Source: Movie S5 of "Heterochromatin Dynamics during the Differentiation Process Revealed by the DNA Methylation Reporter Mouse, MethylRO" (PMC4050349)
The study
The authors knock a red fluorescent methyl-DNA-binding probe into the ROSA26 locus of mice and mouse embryonic stem cells (ESCs), and use it to follow methylated DNA and heterochromatin in living cells, embryos and tissues.

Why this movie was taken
It is the ESC counterpart of movies of preimplantation embryos, made to look at the probe's nuclear pattern in relation to the cell cycle. Live mouse ESCs express H2B-EGFP (histone, labels all chromatin) and mCherry-MBD-NLS (methyl-CpG-binding domain of human MBD1 with a nuclear localization signal; reports methylated DNA). The authors call bright spots of this probe heterochromatic foci and place them at pericentromeric regions. Three panels, left to right: H2B (grey), MBD (grey), Merge (H2B green, MBD red). The printed clock runs from 00:00 to 04:50, probably hours:minutes, which would be about 10 min per frame over 30 frames. No scale is given.

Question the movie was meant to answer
How does the pattern of the MBD probe in ESC nuclei behave over time and through the cell cycle?

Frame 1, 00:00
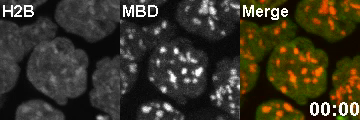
These mouse embryonic stem cells, packed together as in a colony, are all in interphase apart from one uncertain object at the field's edge, and their methylated DNA is gathered into compact heterochromatic foci. Mouse chromosomes carry long, CpG-methylated satellite repeats beside their centromeres, and in interphase these regions from several chromosomes are known to cluster into chromocenters. The MBD probe binds methylated CpGs, so a focus reports a dense concentration of them, while H2B-EGFP shows all the chromatin and therefore the cell-cycle stage.

The central nucleus has decondensed chromatin filling a lobed outline, with no separate chromosomes in H2B. The probe concentrates in roughly fifteen foci, some rounded and some elongated or touching, over a weak nucleoplasmic background of unbound probe or sparser methylation. H2B is raised at every one of these foci, typically about 1.5-fold, so they are compact chromatin. The probe is raised about four-fold, so its contrast probably reflects methyl-CpG density as well as compaction. Neighbours differ in focus number and size, which could come from cell-cycle stage, cell-to-cell variation or the optical plane. G1, S and G2 cannot be told apart here.

A small, very H2B-bright body at the lower edge sits in a faint, smooth-edged haze of probe that fills the space around it. That fits a mitotic cell whose open envelope has released unbound probe better than dying chromatin, though most of the cell is out of view. The movie can now test whether foci persist, fuse or rearrange as cells approach and pass through division.

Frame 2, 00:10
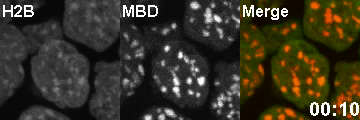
The central cell stays in interphase, and its heterochromatic foci largely keep their arrangement while the nucleus around them changes shape. Its H2B outline goes from lobed to a smoother oval within ten minutes. Squeezing by neighbours or the cell's own cytoskeleton could do this, as ESC nuclei are known to be soft, with little lamin A/C; a rotation or a shift in optical plane could also contribute.

Most MBD foci can be matched one to one, including the pair near the upper edge and the large one at the side, so these methylated domains persist and are mostly carried along with the nucleus. Local rearrangement is modest: the elongated central focus now reads as a longer chain with a distinct lower body, and the touching group beside it is strung out into smaller spots. Chromocenters may be shifting or partly separating, but one optical section cannot exclude neighbours entering the plane.

H2B shows no condensing chromosomes. The H2B-bright body at the lower edge is no longer visible, so its identity stays unresolved.

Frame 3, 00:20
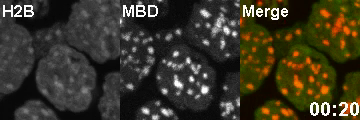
The central cell is still in interphase, with decondensed H2B, and its heterochromatin keeps the same large landmarks while smaller foci are rearranged. The big MBD focus at the side and its smaller neighbours can still be followed. The central chain now reads as a compact, two-part body, so the lengthening I noted earlier did not continue and was probably a change of orientation or overlap. The string of spots beside it has become a V-shaped group with separate foci nearby, and a row of foci has appeared across the nucleus's upper part.

Foci this numerous are unlikely to have formed anew in ten minutes; existing chromocenters probably rotated or moved into the optical plane. Neighbouring nuclei also show altered focus patterns and move by different amounts, the upper one coming closer to the central cell, so the cells themselves are moving within the colony.

A small H2B-poor, MBD-poor gap near the central nucleus's upper edge could be a nucleolus or a fold in the envelope.

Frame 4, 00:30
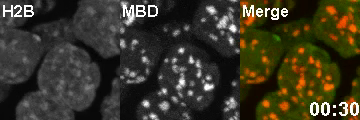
The central cell remains in interphase, with H2B still decondensed, while its nucleus deforms again: a shallow notch and a rounded bulge now mark the side facing the open gap between cells. The small chromatin-poor gap near its upper edge is no longer distinct, which makes a transient envelope fold somewhat more likely than a nucleolus, though a change of optical plane could also hide it.

The large MBD focus at the side persists. The central two-part body again looks like a chain, and the V-shaped group has become a line of spots. This back-and-forth favours rotation and shifting overlap of stable chromocenters over steady fusion or splitting.

The lower neighbour now abuts the central nucleus and shows more foci, while the upper neighbour has moved away, its loose central cluster reoriented rather than dispersed. The left neighbour has an H2B-bright, MBD-poor spot at its edge. This could be compact chromatin with little methyl-CpG, or a nearby fragment, but one frame cannot decide.

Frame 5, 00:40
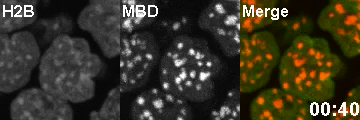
The central nucleus becomes more deeply lobed while still in interphase. H2B remains decondensed, but a new cleft cuts in beside the large MBD focus, and the earlier notch now separates a shoulder from a side bulge. Faint H2B haze beyond the bulge suggests that this lobe continues out of the plane. Cytoskeletal forces on a soft nucleus could cause such folding; without condensing chromosomes, it is not evidence of mitosis.

The outer parts of the lobes contain diffuse chromatin but almost no foci, while the upper focus, the diagonal row and the large side focus keep their order. The envelope therefore seems to deform more than the chromocenter arrangement inside it. The central chain now reads as a wedge-shaped body above a separate lower group, through either real separation or tilting.

The left neighbour is rounder and shows more foci, probably through a shifted section. Its H2B-bright edge spot is gone, so that stays unresolved. The upper neighbour has moved farther away.

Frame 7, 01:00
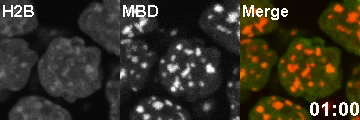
The central cell's nucleus rounds up again during interphase: the deep cleft beside the large MBD focus has closed, and the separate side bulge has merged into a smoother outline. Such rapid reversal fits a soft nucleus yielding to changing cytoskeletal or neighbour forces. A chromatin-poor pocket at the upper edge became a distinct H2B-rimmed loop, then flattened, which favours an envelope fold or bleb over a nucleolus.

The methylated domains survive this reshaping. The large side focus and the upper focus remain recognisable, while the central and lower groups tilt into a compact body, a short rod and a lower cluster. Local movement or partial clustering is possible, but not clear fusion.

The left neighbour changes its visible foci much faster, probably by rotating or moving through the plane. An H2B-bright, MBD-poor streak appeared briefly inside it; motion between channel exposures might explain this mismatch, as could compact chromatin with little methyl-CpG. No cell in view shows separate condensed chromosomes, although the lower-right neighbour's H2B has become somewhat grainier since 00:40, which could be early condensation or a changed section.

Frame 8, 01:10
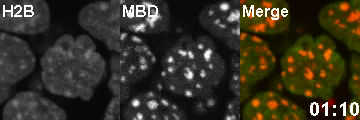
The central nucleus, still in interphase, folds again: its smooth outline has broken into several rounded lobes along the upper edge and a small knob below, so the rounding at 01:00 was only a pause. Dynamic cytoskeletal forces on a compliant envelope are the likely cause. H2B shows no separate chromosomes or collapsed chromatin, which argues against both mitosis and late apoptosis. The H2B-poor pocket between the upper lobes is back, again fitting a fold.

Inside, the heterochromatic foci turn together. The large MBD focus formerly at the side now lies near the upper lobes, the upper pair has moved toward the left neighbour, the focus beyond it has slid down that side, and the central rod has swung round. All fit one counterclockwise turn of roughly 40 degrees, so the nucleus has probably rotated in the plane. Rotation alone does not explain everything: the large focus opposite has no clear counterpart and the lower cluster is much reduced, leaving sparse nucleoplasm there. Tilt out of the section is likelier than dissolution in ten minutes. The rod is now a compact body, through reorientation or clustering.

The lower-right neighbour's chromatin has coarsened into clumps with clear gaps, while the left neighbour stays smooth, so that cell is probably entering prophase.

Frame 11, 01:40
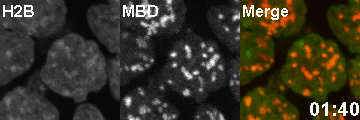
The central cell remains in interphase, and its nucleus partly relaxes: the small upper lobes merge into two broad ones separated by a cleft, while the lower knob persists. H2B stays decondensed. The upper-left and bottom MBD foci keep their places, so the rotation seen at 01:10 has not visibly continued. Elsewhere, the upper pair becomes one upright rod, and the elongated focus opposite becomes a larger group. Chromocenters may be clustering here, but foci tilting into the plane would look similar. The central body stretches into a chain by 01:20, then shortens, again favouring shifting overlap over fusion.

The left neighbour's foci change every ten minutes, yet an H2B-bright, MBD-poor spot persists from 01:20 onward. For this spot, motion between exposures is now unlikely; compact chromatin with little methyl-CpG or an H2B accumulation remain possible.

In the lower corner, where a neighbour's chromatin had coarsened at 01:10, very H2B-bright, separate clumps of chromatin lie at 01:20. This is probably the same cell reaching prometaphase. Its chromosomes leave view by 01:30, but a faint probe haze fills that corner and fades by 01:40, as expected if unbound probe had spread through mitotic cytoplasm. Its later stages are not seen.

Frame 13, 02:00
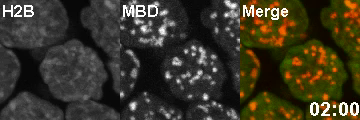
The central cell, still in interphase, turns its nucleus by roughly 45 degrees counterclockwise, almost all of it after 01:50, and the methylated domains travel together. The large MBD group at the side moves up to the top, the upper group moves toward the left neighbour, the bottom focus swings to the other side, and the central chain tilts to match. An H2B-bright, MBD-poor patch under the rim shifts through a similar angle, independently supporting in-plane rotation. Groups still change shape (the upper one now looks like a small ring), so tilt or local motion is added.

Nuclear rotation in other cells can be driven by microtubule motors; here the whole cell may be turning, as cytoplasm is unlabelled. The lower knob has flattened and the rim is finely scalloped, so the envelope also keeps deforming.

The left neighbour's foci now line its nuclear edge, and its MBD-poor spot is gone, while the upper-right neighbour develops a lobe. No chromosomes are condensing.

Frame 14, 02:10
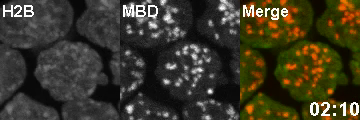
The central cell's nucleus keeps turning counterclockwise while still in interphase, but more slowly: roughly 10 to 20 degrees, against about 45 in the previous interval. The left MBD group, the focus below it and the bright bottom focus all shift in the same sense, and the H2B-bright, MBD-poor patch stays beside the left group. Chromatin and envelope thus probably turn as a unit, driven by the cytoskeleton or by the whole cell turning.

The left group's small ring is now a bar, and the upper foci spread into a clearer arc. This fits tilt or local movement of linked chromocenters better than fusion. H2B looks slightly more granular, but without separate chromosomes this is not evidence of prophase. A faint, focus-poor knob now protrudes from the right side, either the earlier lower knob carried round or a new bleb.

The upper and left neighbours also shift and change their focus patterns, narrowing some gaps between nuclei, so motion within the colony may contribute to the turning.

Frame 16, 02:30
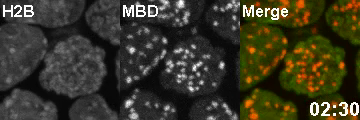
The central cell may be nearing mitosis: its chromatin is becoming coarser, with fine H2B grains and strands by 02:20 and a more distinct network by 02:30. The left neighbour stays comparatively smooth, so a general imaging change is unlikely, although the upper-right nucleus also looks textured. Late G2 or very early prophase is possible, but no separate chromosomes are resolved and the nucleus still has a bounded, now strongly scalloped outline.

Its methylated domains also change. A top cluster and a lower diagonal chain at 02:20 give way to many smaller, more evenly spread foci. Chromocenters could be loosening as chromosomes begin to condense individually, but the pattern no longer follows a simple in-plane turn, so tilt or a new section may contribute. The side knob is gone.

The left neighbour moves in until it nearly touches the central nucleus, and some of its MBD foci coincide with H2B-bright spots, consistent with compact pericentromeric chromatin. A faint probe spot in H2B haze above the central cell is probably an out-of-plane nucleus.

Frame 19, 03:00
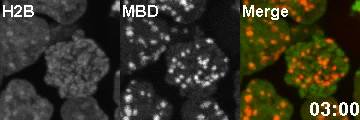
The central cell has very probably entered prophase: its H2B-labelled chromatin resolves from a fine grain at 02:40 into thick, short strands with clear gaps by 03:00, while the left neighbour stays smooth. Faint diffuse MBD probe is still confined within its bounded, scalloped outline, which suggests the envelope has not yet broken down. A focus-poor knob now projects from the upper edge.

Methylated domains persist through this condensation as many compact foci, and much of their rearrangement is the nucleus turning. The whole pattern rotates counterclockwise by roughly 25 degrees from 02:40 to 02:50 and another 45 by 03:00, the same sense as around 02:00. In other cells dynein and kinesin-1 are recruited to nuclear pores in G2 and move the nucleus before mitosis (PMC2850381); similar motors might supply the torque here, but the whole cell could be turning instead. What rotation leaves unexplained, such as the tight central cluster at 03:00, may come from chromosomes individualising or from tilt.

The upper-right neighbour is further ahead. Its texture was coarse at 02:40, and by 02:50 only very bright, arm-like H2B chromatin remained, with MBD foci at or near its ends, as expected for mouse chromosomes with near-terminal centromeres. This fits prometaphase better than apoptosis, though the field edge cuts it off. A faint probe haze around it suggests unbound probe released by envelope breakdown. The coarseness I noted there at 02:30 was thus probably early condensation.

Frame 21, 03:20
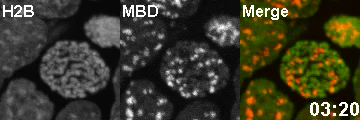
The central cell moves into late prophase: its chromatin looks like a fine meshwork at 03:10, then thick, winding threads separated by clear gaps at 03:20. The lobes and upper knob are absorbed and the nucleus rounds into an oval, probably as the cell rounds for mitosis. Diffuse MBD probe stays inside this outline, so the envelope is probably still largely intact.

Methylated domains stay compact throughout. The foci scatter as separate spots at 03:10, then mostly ring a focus-poor centre, where H2B threads remain. Prophase chromosomes are known to contact the envelope, which could hold pericentromeres outward, but a shifted section could look similar.

The upper-right chromatin is a ring with MBD foci mainly inside its rim at 03:10, suggesting a rosette with centromeres inward. By 03:20 it is a smooth, very H2B-bright oval with merged foci, and the surrounding probe haze has faded. This suggests a re-forming daughter nucleus that has recaptured probe, but anaphase was not seen, so a tilted metaphase plate or another cell remains possible.

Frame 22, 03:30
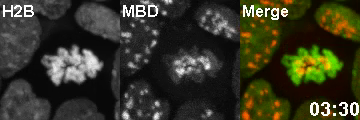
The central cell has broken down its nuclear envelope and entered prometaphase within ten minutes. The rounded meshwork of threads has collapsed into a much smaller, H2B-brighter mass with blunt chromosome arms projecting all round. The diffuse MBD probe no longer fills a bounded nucleus; a very faint haze surrounds the chromosomes, as expected if unbound probe has spilled into the cytoplasm.

The methylated domains stay on the chromosomes but reverse their layout: foci that ringed a focus-poor centre now crowd along the middle of the mass, while the arms outside carry little probe. Spindle microtubules probably pull the near-terminal centromeres inward, with arms trailing outward. The mass is elongated, so a plate may be forming, and the narrow H2B-poor cleft inside could be a tilted rosette's centre.

The upper-right nucleus is now larger, dimmer in H2B and contains separate foci. This decondensation makes the tilted metaphase plate I considered at 03:20 unlikely, and favours a daughter nucleus entering G1, if it is the same cell.

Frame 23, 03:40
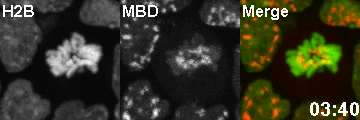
The central cell arranges its chromosomes into a clearer rosette without yet separating them: it is in prometaphase, or already at metaphase with its plate seen tilted. The H2B mass keeps its area and is only slightly less elongated than at 03:30, with rod-like arms and one loop-like projection radiating from a small, irregular chromatin-poor centre. The MBD foci now form a broken ring around that gap, leaving the outer arms probe-poor. This strengthens the tilted-rosette reading: spindle microtubules probably hold the near-terminal centromeres inward around the spindle axis while arms are pushed outward. A metaphase plate viewed partly along the spindle would look much the same, so the ring does not settle the stage. The whole mass also shifts slightly, so chromosome movement and spindle tilt may both contribute.

Methylated pericentromeres thus stay compact and probe-bound. Their foci are smaller and more separate than at 03:30, but the brightest remain nearly as bright as in late prophase, so the probe is not lost from them. Faint diffuse probe still fills the rounded cell around the chromosomes, consistent with an open envelope.

The left neighbour's foci line up along the edge facing the dividing cell, and the lower neighbour looks more notched; neither shows condensation. The upper-right nucleus moves away, still decondensed.

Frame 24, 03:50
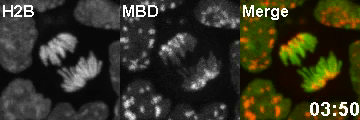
The central cell has entered anaphase, having split its chromosomes within the ten minutes since 03:40. A metaphase plate was not seen edge-on: it either fell between frames or was the tilted ring at 03:40. The single rosette is now two H2B-bright sets of rod-like arms moving toward opposite poles, with a chromatin-poor gap between them.

The methylated domains lead the way: MBD foci line the poleward edge of each set, while the arms trail toward the midzone with only weak probe. This is the expected geometry for mouse chromosomes, whose near-terminal centromeres are pulled by kinetochore microtubules once cohesin is cleaved. Each set carries its own row of foci, as bright as in prophase, so the methylated pericentromeres have been shared between the sisters and stay probe-bound throughout.

The spindle axis now lies largely in the image plane, whereas the 03:40 ring suggested a more end-on view, so the spindle probably turned before anaphase. Neither set yet has a bounded, probe-filled nucleus. The probe haze in the cytoplasm has thinned but not gone. The neighbours remain in interphase.

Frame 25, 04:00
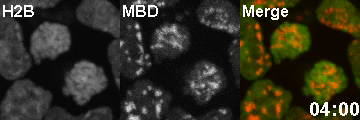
The dividing cell has passed from anaphase into telophase. Its two chromosome sets are now well apart, their centres more than half again as distant as at 03:50, probably because the spindle elongated. In each set the separate arms have drawn together into a rounded, H2B-dimmer mass with a granular texture, so the chromatin is starting to decondense. Each mass keeps a short projection, probably arms not yet drawn in.

The methylated pericentromeres no longer form a thin poleward row. MBD foci spread across each mass as a broken network, although the midzone-facing margin stays probe-poor, so some anaphase polarity survives. Tilting of the chromosome discs toward a more end-on view could explain much of this, alongside real repositioning. The foci are small and crowded compared with the neighbours' larger, separate ones, so chromocenters have probably not fully regrouped. Weak probe fills both rounded outlines, and the faint probe haze that filled the mitotic cytoplasm has fallen to background. Unbound probe has thus returned to the two masses within ten minutes. Import through re-forming envelopes is the likeliest reason, though rebinding to chromatin could contribute.

The left neighbour narrows where the upper daughter approaches, probably by compression.

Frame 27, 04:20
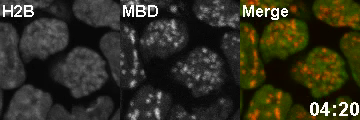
The two daughter cells leave telophase and are probably entering G1, their nuclei swelling as chromatin decondenses. Most of the expansion and H2B dimming occurs by 04:10. By 04:20 the ragged arm projections have given way to smoother outlines, although H2B remains grainier than in the neighbours. Diffuse MBD probe fills both nuclei against cytoplasm that stays dark, strengthening the case for a re-formed envelope importing probe through its NLS.

Methylated domains follow more slowly: the crowded network loosens at 04:10, then resolves into many small, separate foci. In one optical section each daughter shows roughly as many foci as its mother did in early interphase, about twenty give or take a few, but they are packed into a nucleus little more than half the area, and each stands out from the nucleoplasm only about half as brightly. Part of that is expected without any unclustering, since each daughter takes one sister chromatid and so, if the mother had replicated its DNA, half the methylated DNA per pericentromere. Decondensation may also spread pericentromeres apart before they regroup.

The upper daughter keeps a focus-poor margin toward its sister, a trace of anaphase polarity. The lower one has largely lost it: foci are scattered widely and occupy a new side lobe, though tilt may contribute. Swelling and slight approach narrow the gap between the sisters.

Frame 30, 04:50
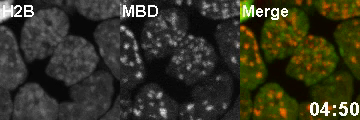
The two daughters settle into probable early G1 and their nuclei come together, nearly touching by 04:30 and abutting from 04:40. The lower one does most of the moving, probably as the cells respread after division, though the membranes are unlabelled. Its side lobe is drawn in by 04:30. The upper nucleus lengthens, and small H2B-poor holes are clear in it by 04:50; these could be re-forming nucleoli.

The methylated domains change little in kind. Foci stay small, scattered and dimmer than the left neighbour's, and have not brightened since 04:20. An hour after anaphase, then, chromocenter regrouping has no visible start in this section, although unreplicated daughter chromosomes should in any case carry less methylated DNA per focus than an older, replicated cell. The upper daughter now carries foci on the side facing its sister, so the anaphase polarity noted at 04:20 has faded, by chromatin movement or nuclear rotation.

Across this division, then, the probe stays on compact pericentromeric foci throughout; their grouping and position change. A very H2B-bright body entering at the upper corner could be mitotic, but is mostly hidden.

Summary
Mouse ESCs keep methylated, satellite-rich pericentromeres clustered in chromocenters, which the MBD probe marks as foci while H2B shows chromosome state. From 00:00 to about 02:10, the central cell was in interphase. Its nucleus lobed, rounded up and turned counterclockwise in bursts, by probably 40 degrees at 01:10 and about 45 around 02:00, under cytoskeletal forces or with the whole cell, largely carrying its foci along. Chromatin coarsened by 02:30 and was very probably in prophase by 03:00; the nucleus turned another 70 degrees or so from 02:40 to 03:00.

At 03:30 the envelope had broken down, judging by the loss of nuclear probe. By 03:40 the chromosomes formed a rosette with pericentromeres inward and probe-poor arms outward, as expected for near-terminal centromeres held by the spindle. At 03:50 foci led both anaphase sets poleward. From 04:00 the sets rounded and decondensed, and the cytoplasmic probe haze was already gone, consistent with re-forming envelopes and import. At 04:50 the daughters abut, probably in early G1, with many small foci. An upper-right neighbour also divided, and a lower-right one entered mitosis around 01:20, both partly out of view.

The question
The movie answers this partly. It shows clearly, in one cell, that probe-marked heterochromatin remains focal from interphase through division while its arrangement changes: about twenty relatively large, persistent foci per section (00:00 to 01:50), roughly twenty-five to thirty smaller ones before and during early condensation (02:00 to 03:10), an inward ring (03:40), poleward rows (03:50), then crowded small foci in the daughters (04:00 to 04:50). Unbound probe spreads at 03:30 and is back with the chromatin by 04:00.

It does not show an unmistakable metaphase plate (the 03:40 ring may be one seen tilted), distinguish G1, S and G2, or follow chromocenter regrouping to completion. In what appear to be single sections, tilt can mimic fusion or splitting. Foci report bound probe, so constant methylation levels are not proven.

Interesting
First, foci were already smaller and more numerous at 02:00, before clear condensation, and H2B's extra brightness at the foci fell from about 1.4-fold at the start to 1.3-fold then and 1.2-fold in prophase. Chromocenters may loosen in G2, while the other chromatin condenses toward their density. Confidence is low to moderate, because rotation changed the section. Three-dimensional tracking with a PCNA marker, over many cells, would test it.

Second, foci did not lose brightness in mitosis: their peaks were about the same in late prophase, prometaphase and anaphase, and only a faint haze of probe left for the cytoplasm. A TALE protein that binds the same satellites largely leaves mouse ESC chromosomes from mid to late prophase until telophase (PMC3973286). A small methyl-CpG-binding domain may therefore still reach its sites in condensed chromatin where a larger binder cannot, or simply rebind faster. I am fairly sure of the retention, not its cause. FRAP in mitosis, side by side with a tagged satellite-DNA label, would separate these.

Third, daughters still carry small, scattered foci an hour after anaphase, about half as bright above background as the mother's, although their nuclei have expanded. Chromocenter regrouping may lag behind decondensation, but halving of the replicated DNA would by itself dim each focus. I am fairly confident of the dimming for this pair only. Tracking daughters in 3D through G1 and S, with and without HMGA1, which is needed for chromocenter formation in other mouse cells (PMC5957525), would test it.

